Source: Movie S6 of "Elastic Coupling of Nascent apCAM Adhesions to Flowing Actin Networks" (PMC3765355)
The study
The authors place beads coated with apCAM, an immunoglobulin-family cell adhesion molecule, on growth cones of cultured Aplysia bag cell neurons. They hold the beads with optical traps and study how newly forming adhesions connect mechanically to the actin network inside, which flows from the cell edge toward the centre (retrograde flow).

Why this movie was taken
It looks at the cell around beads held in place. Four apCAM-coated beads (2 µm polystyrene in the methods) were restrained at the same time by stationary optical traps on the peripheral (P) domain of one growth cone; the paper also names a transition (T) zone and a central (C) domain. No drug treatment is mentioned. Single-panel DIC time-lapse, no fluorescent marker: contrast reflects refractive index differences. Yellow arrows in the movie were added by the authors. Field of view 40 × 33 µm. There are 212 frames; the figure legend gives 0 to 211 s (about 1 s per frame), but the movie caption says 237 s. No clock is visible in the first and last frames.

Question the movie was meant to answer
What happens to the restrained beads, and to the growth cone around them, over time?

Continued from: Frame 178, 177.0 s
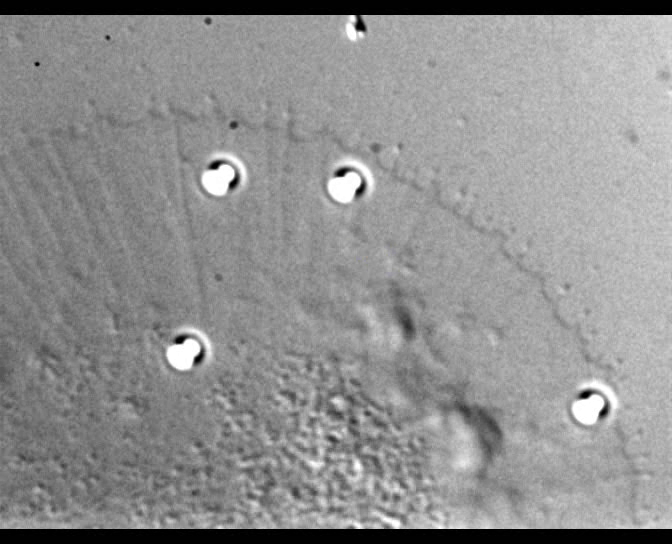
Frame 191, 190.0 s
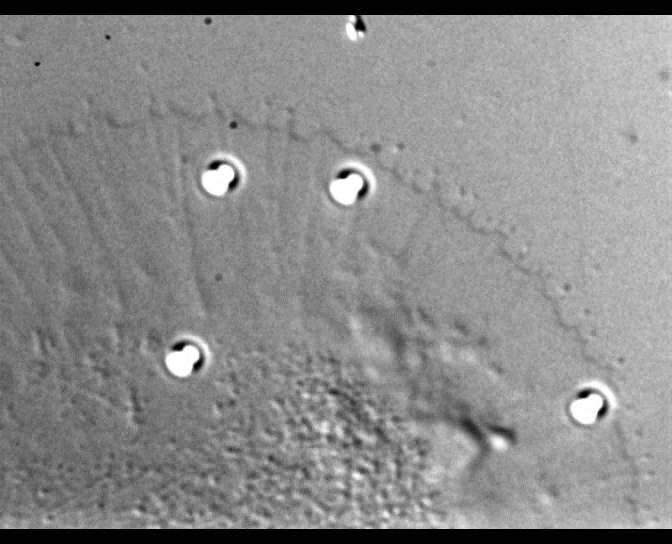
The growth cone now grips the fourth bead, pulls on it and then loses it. Between about 177 and 186 s the bead moves roughly 0.8 µm inward, close to flow speed, with a short pause near 184–185 s. It then springs back, most of the way within a second, and is almost at its starting position by 188 s. The second bead stays still, which argues against stage drift. Probably apCAM–actin links held while trap resistance rose, then broke. This is the same load-and-fail cycle as in this bead's earlier, smaller pulls, but more links probably shared the load this time.

The third bead also recoils, by about 0.3 µm between 177 and 180 s, then creeps roughly 0.25 µm inward by 190 s, so its contact appears to be loading again.

From about 179–181 s a compact, highly refractile ruffle rises between the fourth bead and the arched fold, riding inward at about 0.1 µm/s. The fold narrows into a sharp ridge, consistent with actin compression, while the fold central to the third bead breaks up as it drifts inward.

The first bead slows to about 0.03 µm/s beside the organelle border, supporting slower flow or more slippage there; organelles show no clear advance.

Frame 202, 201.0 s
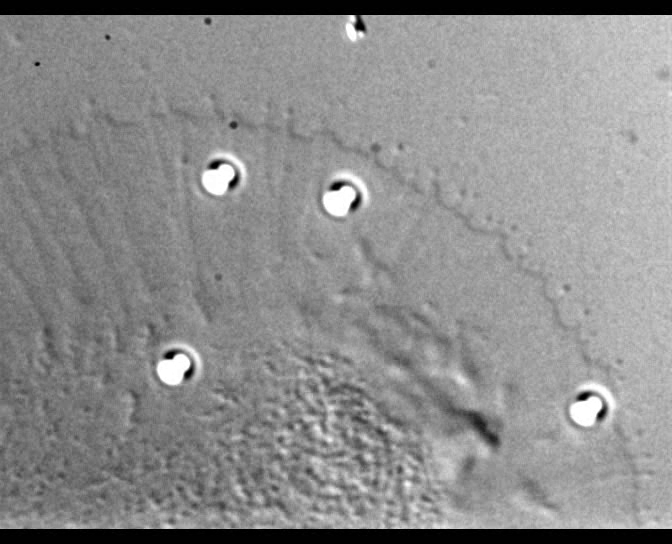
The growth cone now pulls the third bead farther from its trap position than in any earlier attempt. From about 192–194 s the bead moves inward without a visible recoil, covering about 0.8 µm by 201 s at roughly 0.1 µm/s, close to flow speed. The second bead holds and the fourth shifts by no more than about 0.15 µm, so this is not stage drift. Probably enough apCAM–actin links now act together to share the trap load. Having moved almost a bead radius, the bead may be escaping, but the fourth bead's recoil from a similar pull shows the grip could still fail.

The first bead speeds up again to about 0.07 µm/s, but it veers obliquely, moving as much along the organelle border as inward. Flow may turn or weaken there, or the organelles may deflect the bead.

In the transition zone, the compact ruffle joins the sharp ridge by about 194 s. Finer folds align roughly parallel to the organelle border, consistent with incoming actin being compressed there. Organelles still do not extend toward the third bead.

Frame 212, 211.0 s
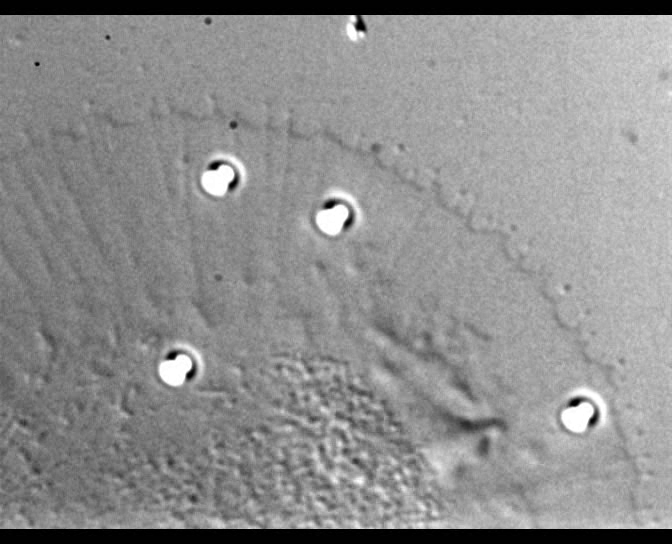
The growth cone now carries the third bead with the actin network, so its contact has probably passed from load-and-fail cycling to a lasting grip. The bead moves about 1.2 µm farther inward at roughly 0.12 µm/s, without recoil. Its total advance since about 192 s is near 2 µm, a whole bead diameter, so it has probably escaped its trap. The streak ahead of it fades, perhaps as its actin disperses.

From about 204–206 s the fourth bead is pulled inward again, by roughly 0.6–0.7 µm, at near flow speed. Its earlier grip broke at a similar distance, so this one may too. The second bead holds.

The first bead nearly stops beside the organelle border, so its last speed-up was brief; flow probably ends or slips there.

The transition-zone ridge bends sharply and breaks in two, while small folds rise edgeward, suggesting continued buckling and turnover. No organelles advance toward the third bead, so its capture preceded any visible central-domain extension.

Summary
The growth cone couples surface contacts to retrograde actin flow, which moves inward at about 0.1 µm/s. ApCAM–actin links probably act as a slipping clutch: the traps hold the beads while flow loads, stretches and breaks the links.

The first bead's contact grips at about 29 s, gives back 0.2–0.3 µm near 36 s, then carries the bead roughly 10–11 µm in total to the organelle border, where it nearly stops by 211 s. The second is drawn only about 0.2 µm inward from 50 s and snaps back at 62–64 s. The third contact lets flow pass, sheds refractile patches or streaks (first seen near 12–14, 53, 87, 102–111, 133 and 161 s), and recoils by 0.2–0.35 µm near 114–118, 137, 165 and 178 s. From about 192 s it carries its bead about 2 µm inward. The fourth is pulled 0.2–0.3 µm and released repeatedly (near 99, 116, 147, 156, 162 and 175 s), then moves about 0.8 µm by 186 s, springs back by 188 s, and is pulled again from about 204 s.

Transition-zone ruffles rise, travel and collapse, notably at 87–118 s and after 158 s, probably as incoming actin compresses and turns over.

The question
The movie answers this partly. Restrained beads do not share one fate: the first and third are carried inward, the fourth is pulled and released many times, and the second, after one brief tug, stays held (compare 0, 62, 164, 186 and 211 s). Around the third bead, the cell repeatedly sends material inward from a nearly stationary contact; 118 s shows a streak breaking as the bead recoils. The leading edge stays roughly in place, and no organelle-rich extension reaches the third bead.

Strengthening coupling is a good inference, because the third and fourth beads' longest pulls come last. But trap force and stiffness are not shown, so unequal or failing traps remain possible. DIC cannot identify the shed material. Absolute times and speeds carry an uncertainty of about 12%, since legend and caption durations disagree, and the image at 11 s repeats the first.

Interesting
1. The third contact sheds material repeatedly before its lasting grip. Failed links may remove actin or receptors, or prime the contact. Repetition is clear; composition and priming are guesses. Image labelled actin and apCAM together while recording bead force, and test whether shedding predicts capture.

2. All four contacts load and fail at least once, yet they reach very different pulls before failing: about 0.2 µm for the second, 0.8 µm for the fourth, and a lasting grip for the first and third. Local receptor density, actin bundles, chance clustering or unequal trap stiffness could set the threshold. The difference is clear, the cause is not. Calibrate each trap, exchange beads between sites and vary apCAM density.

3. Prominent ruffles concentrate in the transition zone between the third and fourth beads, the two that load and fail most often, and some small folds first appear within 1–2 µm central to the fourth. The first bead's path stays comparatively smooth. Held contacts might perturb flow and promote buckling, but ridges were already there at 0 s, so I have low confidence in a bead effect. Compare flow maps and ruffling before and after trapping, with uncoated beads as controls, and inhibit myosin II or Arp2/3 to separate compression from new assembly.

